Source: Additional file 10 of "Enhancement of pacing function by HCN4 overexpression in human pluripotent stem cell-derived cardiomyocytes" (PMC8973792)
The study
The authors insert human HCN4, which encodes a channel carrying a pacemaker current, together with EGFP into the AAVS1 locus of human induced pluripotent stem cells (iPSCs). They turn the cells into cardiomyocytes and test in vitro what the extra HCN4 does to beating and pacing.

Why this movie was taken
It is the control for the pacing test. Cardiomyocytes without HCN4 overexpression (EGFP-positive) were seeded in the centre of a well; four days later EGFP-negative cardiomyocytes from the parent iPSC line were added. In the protocol, beats are counted for 15 s under an optical microscope on day 7, in EGFP-negative cells away from the EGFP-positive area. Left half of the frame: non-overexpressing cardiomyocytes; right half: parent-line cardiomyocytes. The view is transmitted light with no fluorescence, so EGFP is not visible. No clock or scale bar is shown; frame interval and pixel size are not given. Many of the 349 frames are repeats (about 158 distinct).

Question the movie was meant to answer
Do the cells in each half contract, how often, and how is the timing in the two halves related?

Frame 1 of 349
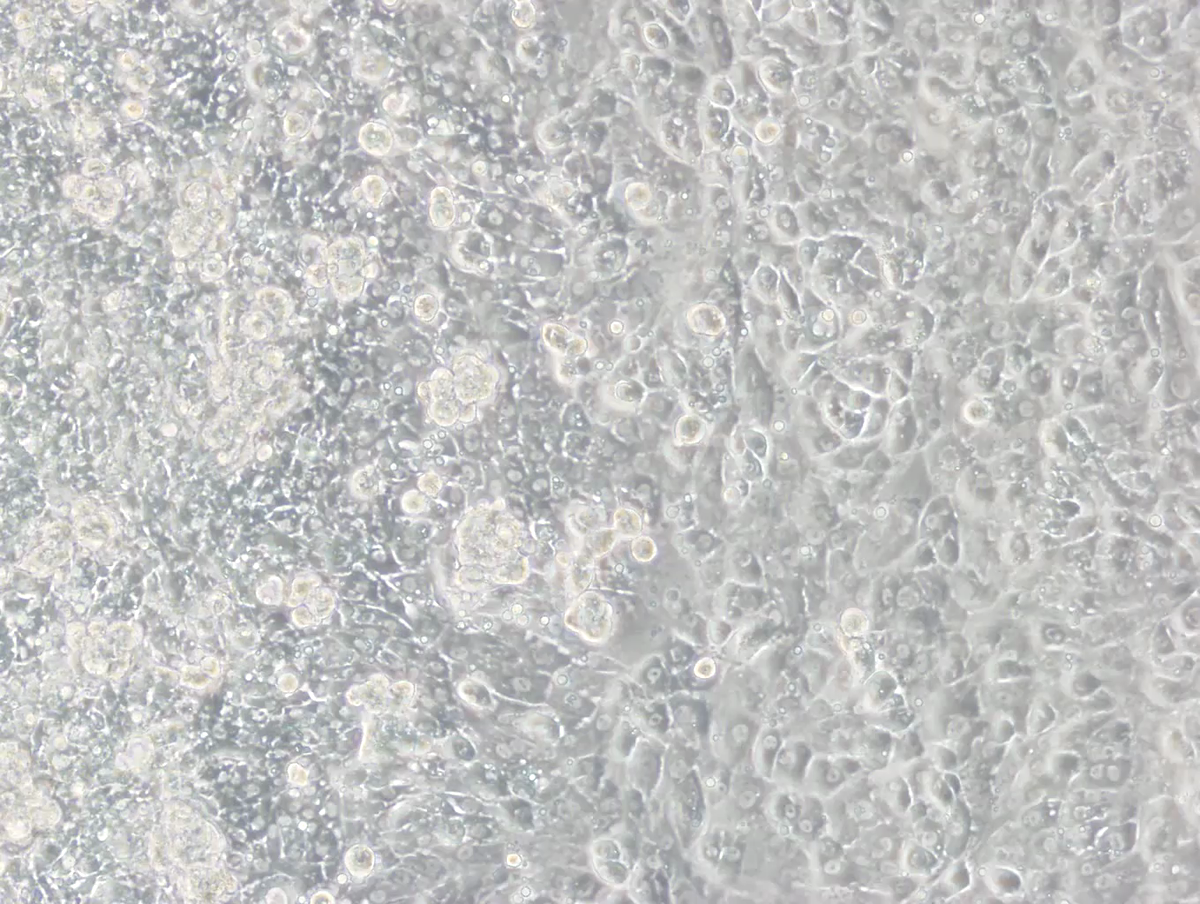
The culture joins two populations of iPSC-derived cardiomyocytes into one sheet: EGFP-marked cells without added HCN4, seeded first, and parent-line cells added four days later. Cardiomyocytes of this kind often fire spontaneously, because inward currents, including the HCN-carried funny current and sodium-calcium exchange, drift the membrane toward threshold. Calcium entry then triggers release from the sarcoplasmic reticulum, and the myofilaments shorten. Where gap junctions couple neighbours, the fastest cells can pace the rest, with little delay over a field this small. As the control, this movie asks what rate and timing the two populations reach without an HCN4-boosted pacemaker; shared timing would show coupling, but not by itself which side leads.

At this moment the older, EGFP-seeded side is a dense, granular multilayer, with rounded cells and clusters sitting on top that are probably poorly attached or dying. The parent-line side is a flatter, nearly confluent monolayer of spread polygonal cells with visible nuclei. Cells appear continuous across the boundary, apart from a few thin patches, so a conduction path is plausible, though junctions cannot be seen in transmitted light. A single frame cannot tell whether either side is contracting or at rest; that needs cell displacement in later frames.

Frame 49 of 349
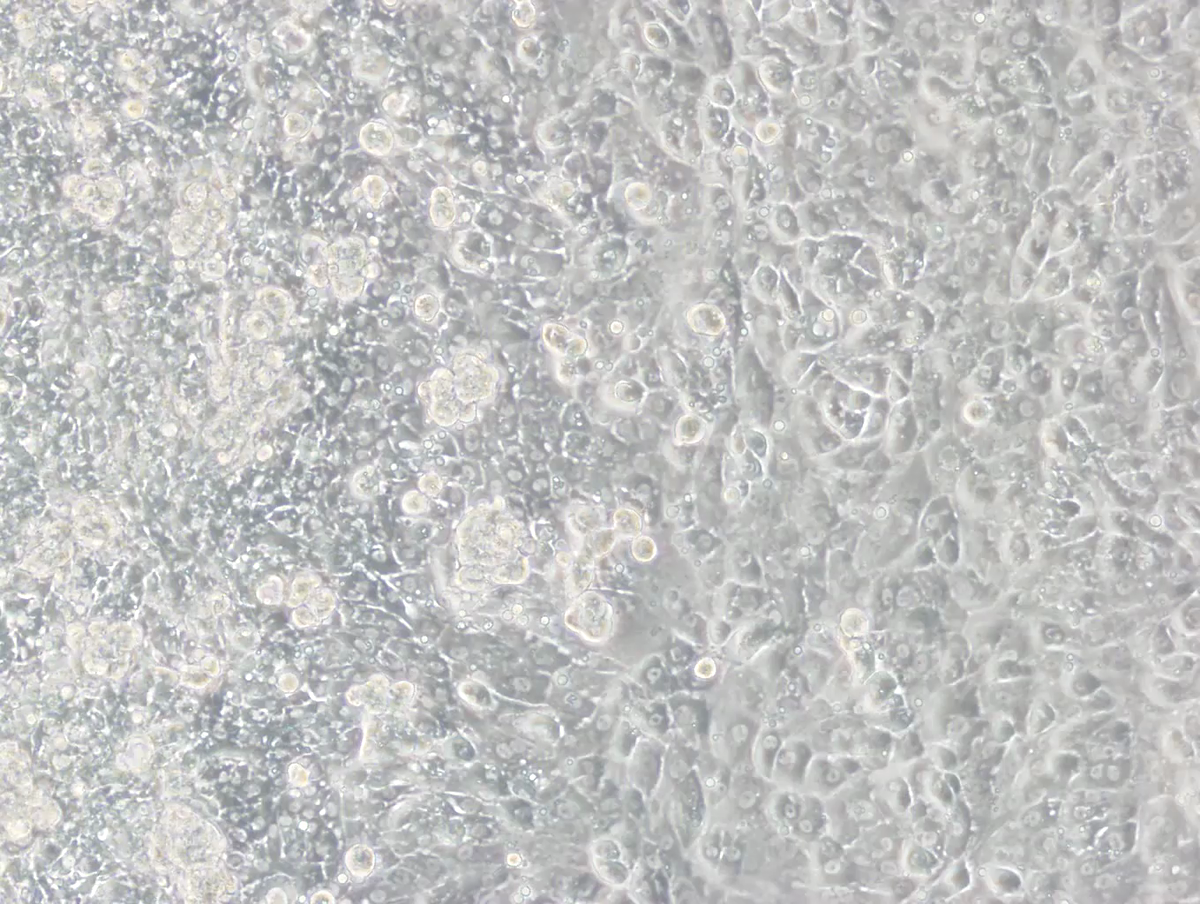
Neither population contracts in this interval, but the sheet is still settling at its start. The dense EGFP-seeded side creeps a very small distance back toward the boundary over roughly the first 25 frames and then stays put; the parent-line cells shift even less. A slow, one-way, decaying shift of this kind is what the last part of relaxation should look like, so the movie probably opens just after a beat, as the final calcium is cleared and the stretched layer lengthens.

After that both halves are in diastole, with cell borders, nuclei and surface clusters all in place. Cytosolic calcium would be low and the membrane perhaps drifting toward threshold on inward currents, though neither is visible. With no onset seen yet, no rate can be given, and shared rest does not show coupling, since uncoupled or quiescent cells would look the same. The rounded cells hold their places on the layer, so they are at least loosely attached rather than drifting.

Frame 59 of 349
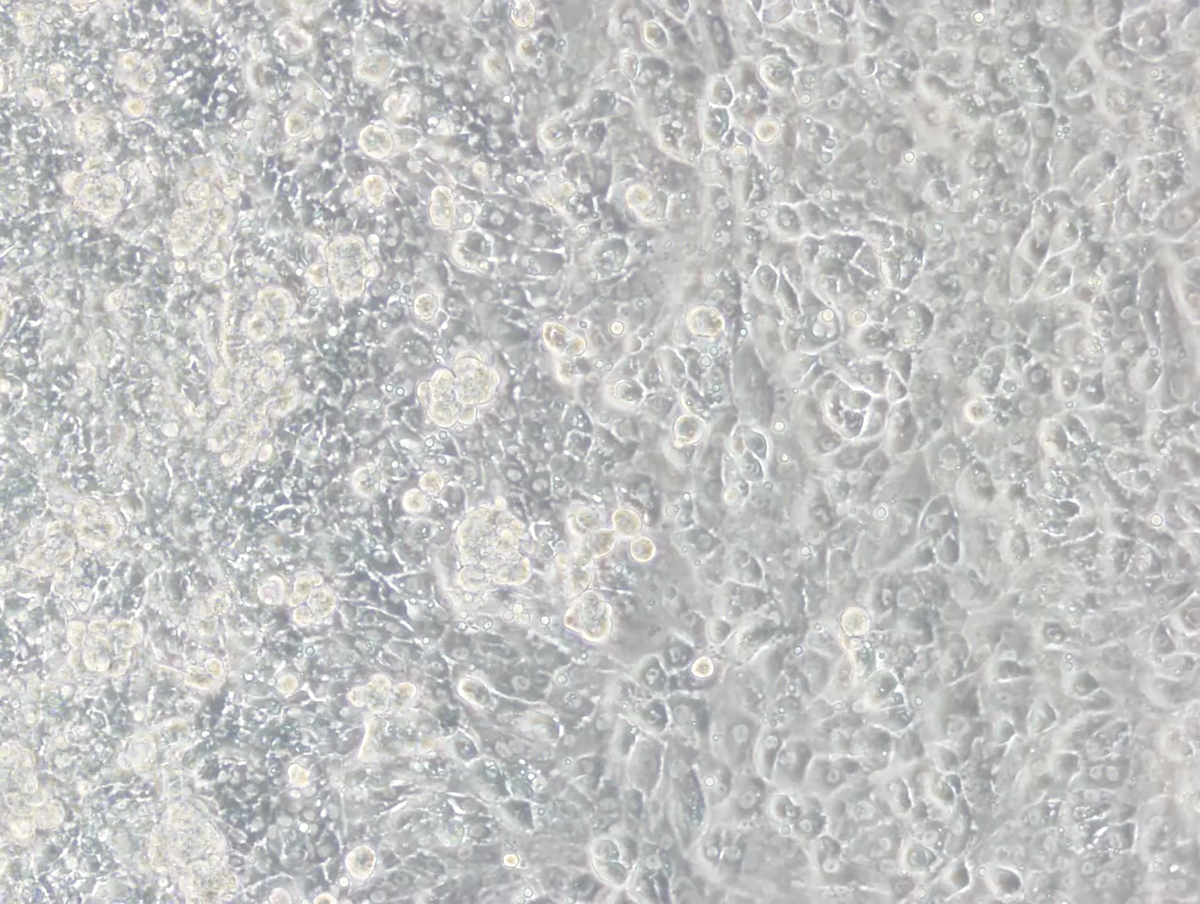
Both populations contract. The dense EGFP-seeded side has shortened by frame 54, when nearly all of it is displaced but only about a third of the parent-line area is; by frame 59 roughly three quarters of the parent-line area is displaced too. The dense side converges on its inner margin: deeper clusters move toward the boundary while cells nearer the boundary move the other way. Released calcium engaging the myofilaments would produce such opposing pulls; a stage shift would move everything one way.

In the parent-line monolayer the movement is smaller, about two thirds of that on the dense side, and it goes in different directions from cell to cell, with borders and nuclei drawn toward local centres. It does not fade with distance from the boundary, so these cells are probably contracting themselves rather than being dragged by their neighbours. The dense side moves first by about one distinct image, and both then share one contraction. That fits an impulse passing between coupled cells, but movement alone cannot show where excitation began, and one beat gives no rate.

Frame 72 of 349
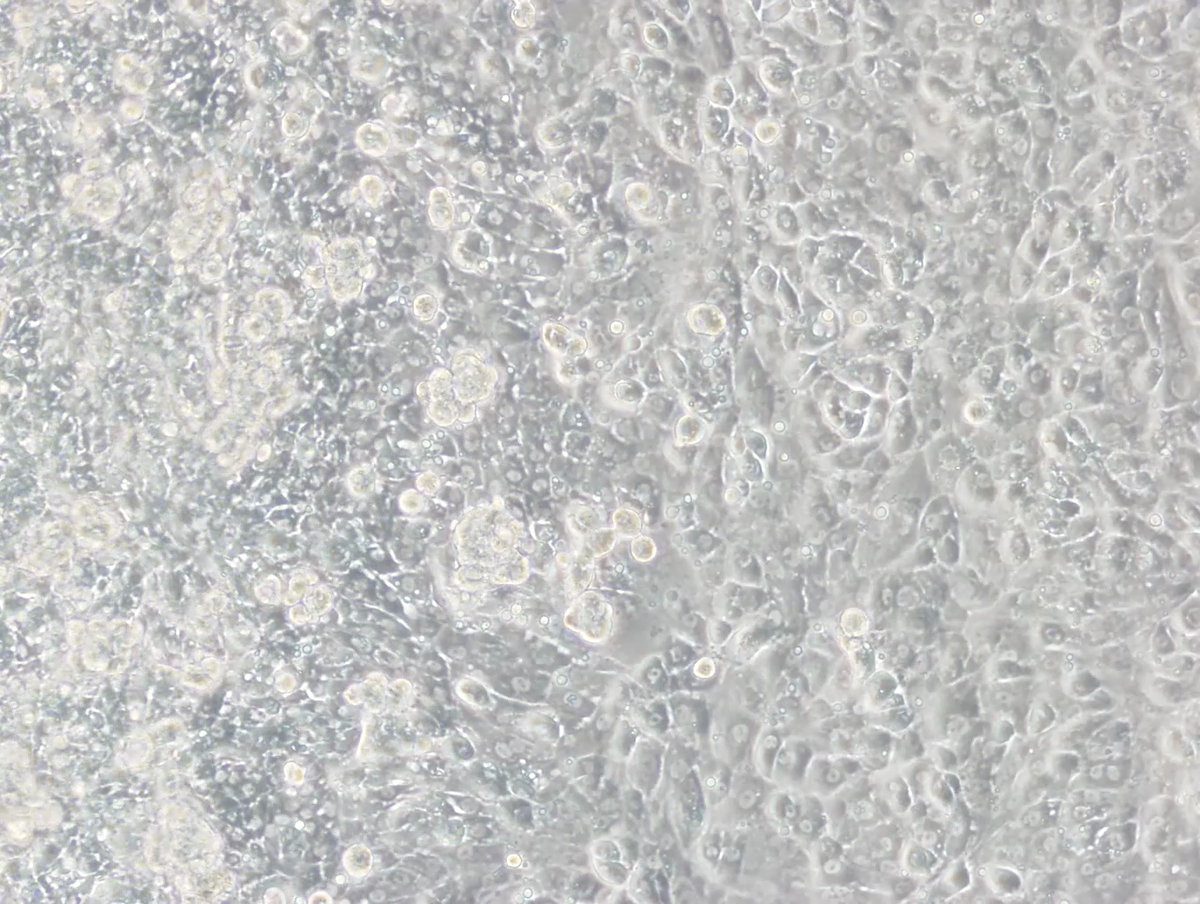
The contraction holds and then begins to release, unevenly. Both populations stay shortened through about frame 65, so this is one sustained beat rather than a first pull followed by a second. By frame 72 most parent-line borders and nuclei have returned much of the way to rest, while the dense EGFP-seeded side is still shortened. Clusters and rounded cells along its inner margin now move together away from the boundary, opposite to their direction at the start of the beat.

The centre of convergence has therefore moved from the inner margin into the dense interior. The simplest explanation is that the margin and the parent-line monolayer relax first and are stretched by a deeper layer that is still pulling. Slower calcium removal or longer action potentials in the multilayer could keep its cross-bridges attached longer, though that is a guess. The cells at the margin are thus probably moved by their neighbours at this stage, not activated anew.

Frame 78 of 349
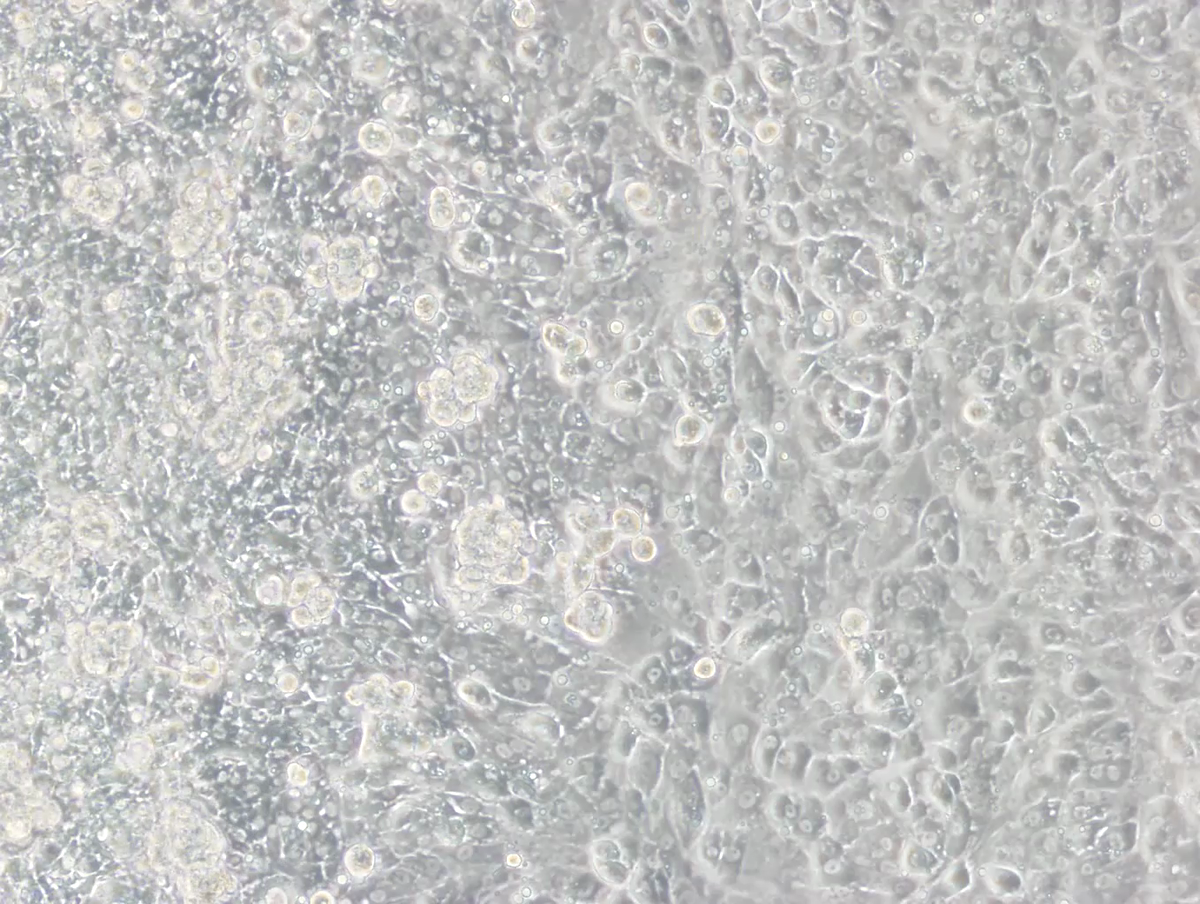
The dense EGFP-seeded side relaxes, completing the beat. Its clusters and rounded cells hold their pulled positions until the last step, then swing back toward the boundary together, leaving only a small residual displacement at frame 78. Relaxation of this kind follows calcium reuptake by SERCA and extrusion by sodium-calcium exchange; as cross-bridges detach, stretched neighbours and matrix pull the layer back. The hold before recoil cannot be read as a contraction duration, because repeated frames may prolong it.

The parent-line cells, which had already released most of their shortening, also give up most of the remainder in this step. Each half has now gone through one complete contraction and relaxation in the same cycle: the dense side started slightly earlier and finished later. A shared cycle fits electrical coupling, but a single coincidence does not establish it, and one beat gives no rate.

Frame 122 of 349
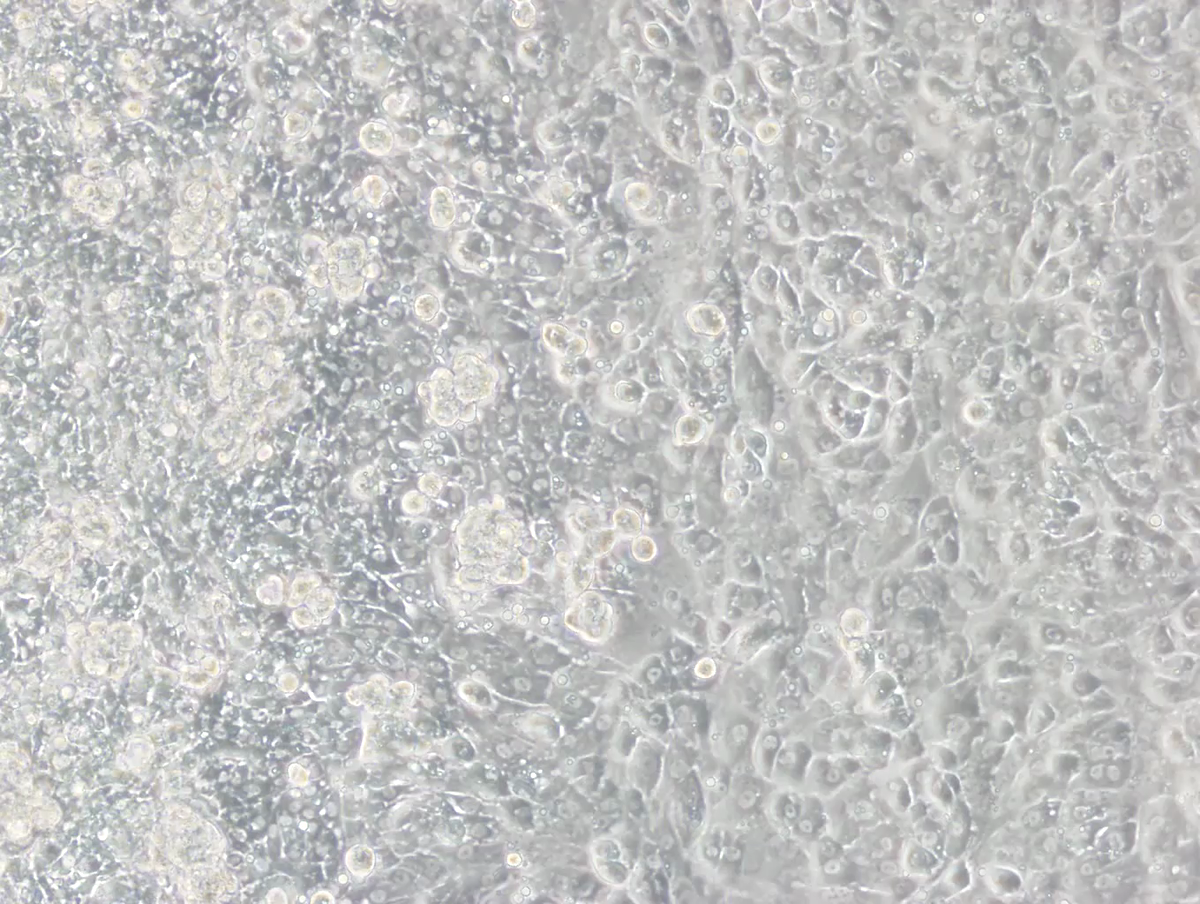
Both populations finish relaxing and enter diastole. The small displacement left on the dense EGFP-seeded side fades by about frame 91, with clusters creeping the last short distance toward the boundary, and the positions then match those held before the beat. A slow tail of this kind fits elastic re-lengthening as the last calcium is cleared. Through the rest of the interval cytosolic calcium is probably low, while inward currents, including native funny current, may slowly depolarize the membrane toward threshold.

The parent-line cells also rest, with borders and nuclei in place and no independent beat of their own. Shared stillness alone is weak evidence of coupling, but it is consistent with one rhythm governing both halves, since a separately firing monolayer might be expected to twitch during such a pause. A few raised clusters change slightly in outline without any coordinated displacement, which is not a contraction.

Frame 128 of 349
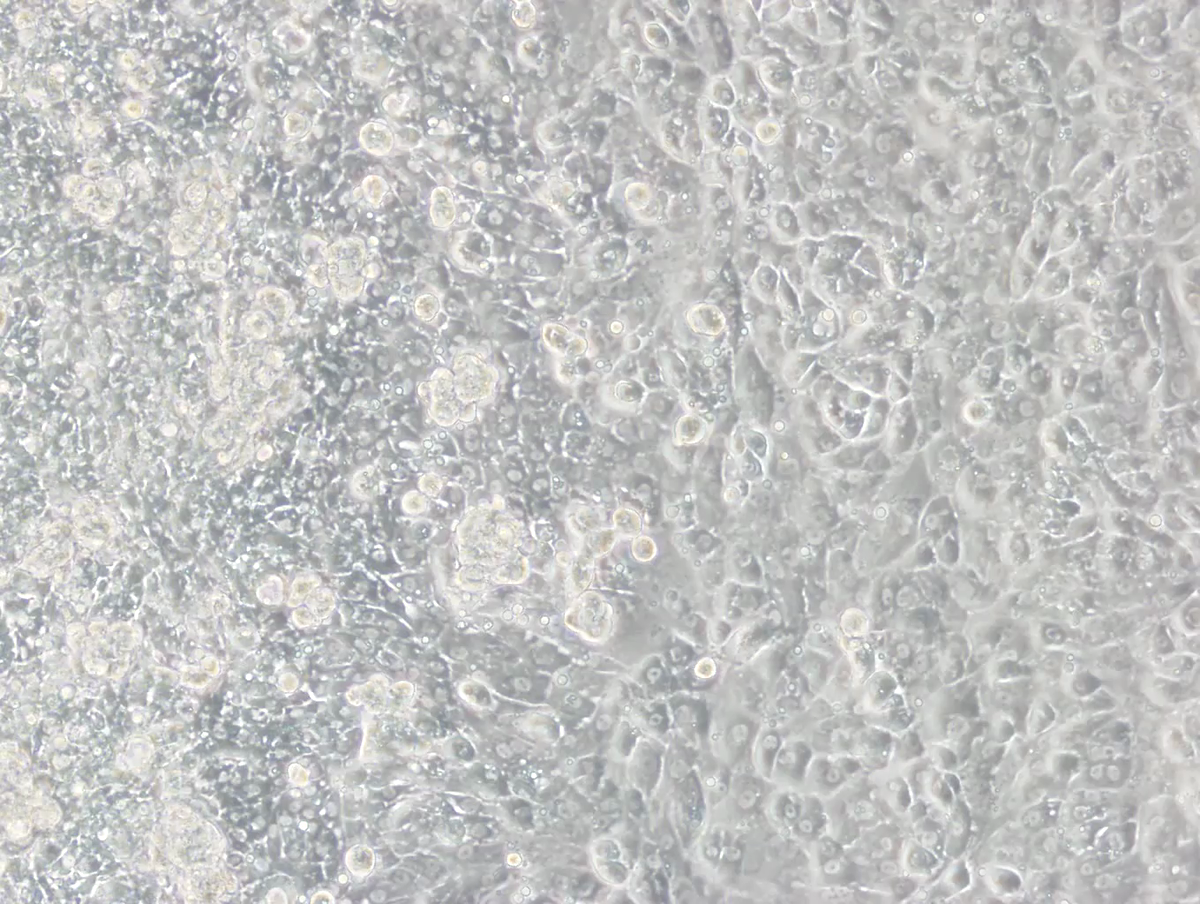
The EGFP-seeded cardiomyocytes probably remain in diastole. Their clusters and the rounded cells riding on them keep their spacing, with no shared pull away from the boundary and no recoil. The faint texture changes in the dense layer are uncoordinated and no larger than flicker, so I count no new twitch. The earlier single beat therefore still stands alone. This stretch is short and may include repeated frames, so the stillness sets no useful limit on the beating rate.

The parent-line cells also hold their borders and nuclei in place. The pause fits a membrane at rest or drifting slowly toward threshold in either population, but membrane voltage and calcium are not visible here. It adds no evidence about coupling across the boundary.

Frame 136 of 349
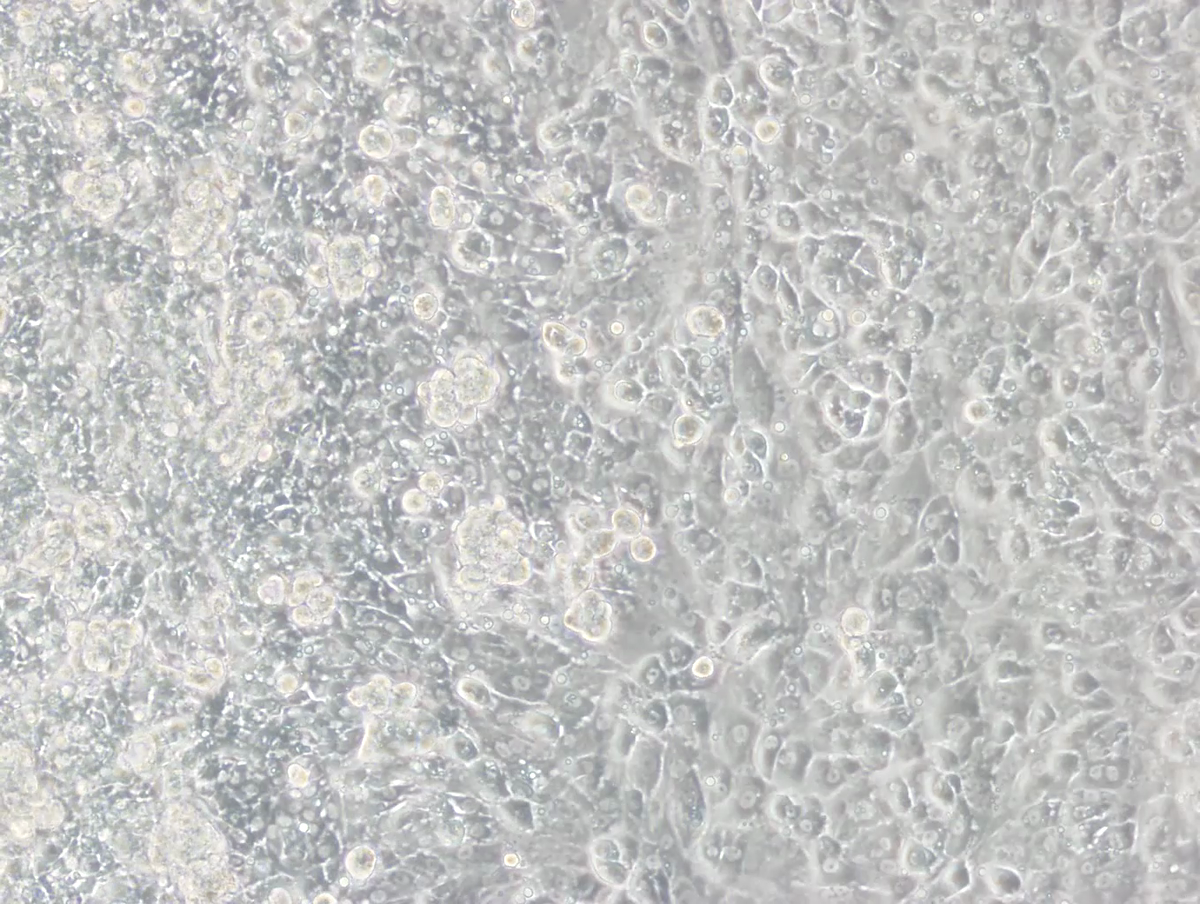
A second beat begins, and it starts on the dense EGFP-seeded side. By frame 129 most of that side has shortened, strongest deep inside and weakening toward the boundary, while almost no parent-line cells have moved. By frame 136 about two thirds of the parent-line area is displaced as well, far from the boundary as much as near it. Clusters and rounded cells again converge on the inner margin, and the parent-line borders and nuclei shift in the same local directions as in the first beat, so the same cells are shortening again.

This graded order, interior first, then margin, then monolayer, fits an impulse that arises in or beyond the dense side and passes through gap junctions into the parent-line cells. It is not proof: in other iPSC-cardiomyocyte sheets, contraction does not always begin in the order of electrical excitation (PMC7511828), and movement in a thick layer may become visible sooner. Contraction is about 77 frames after the first beat, a first estimate of the cycle in frames, not in time.

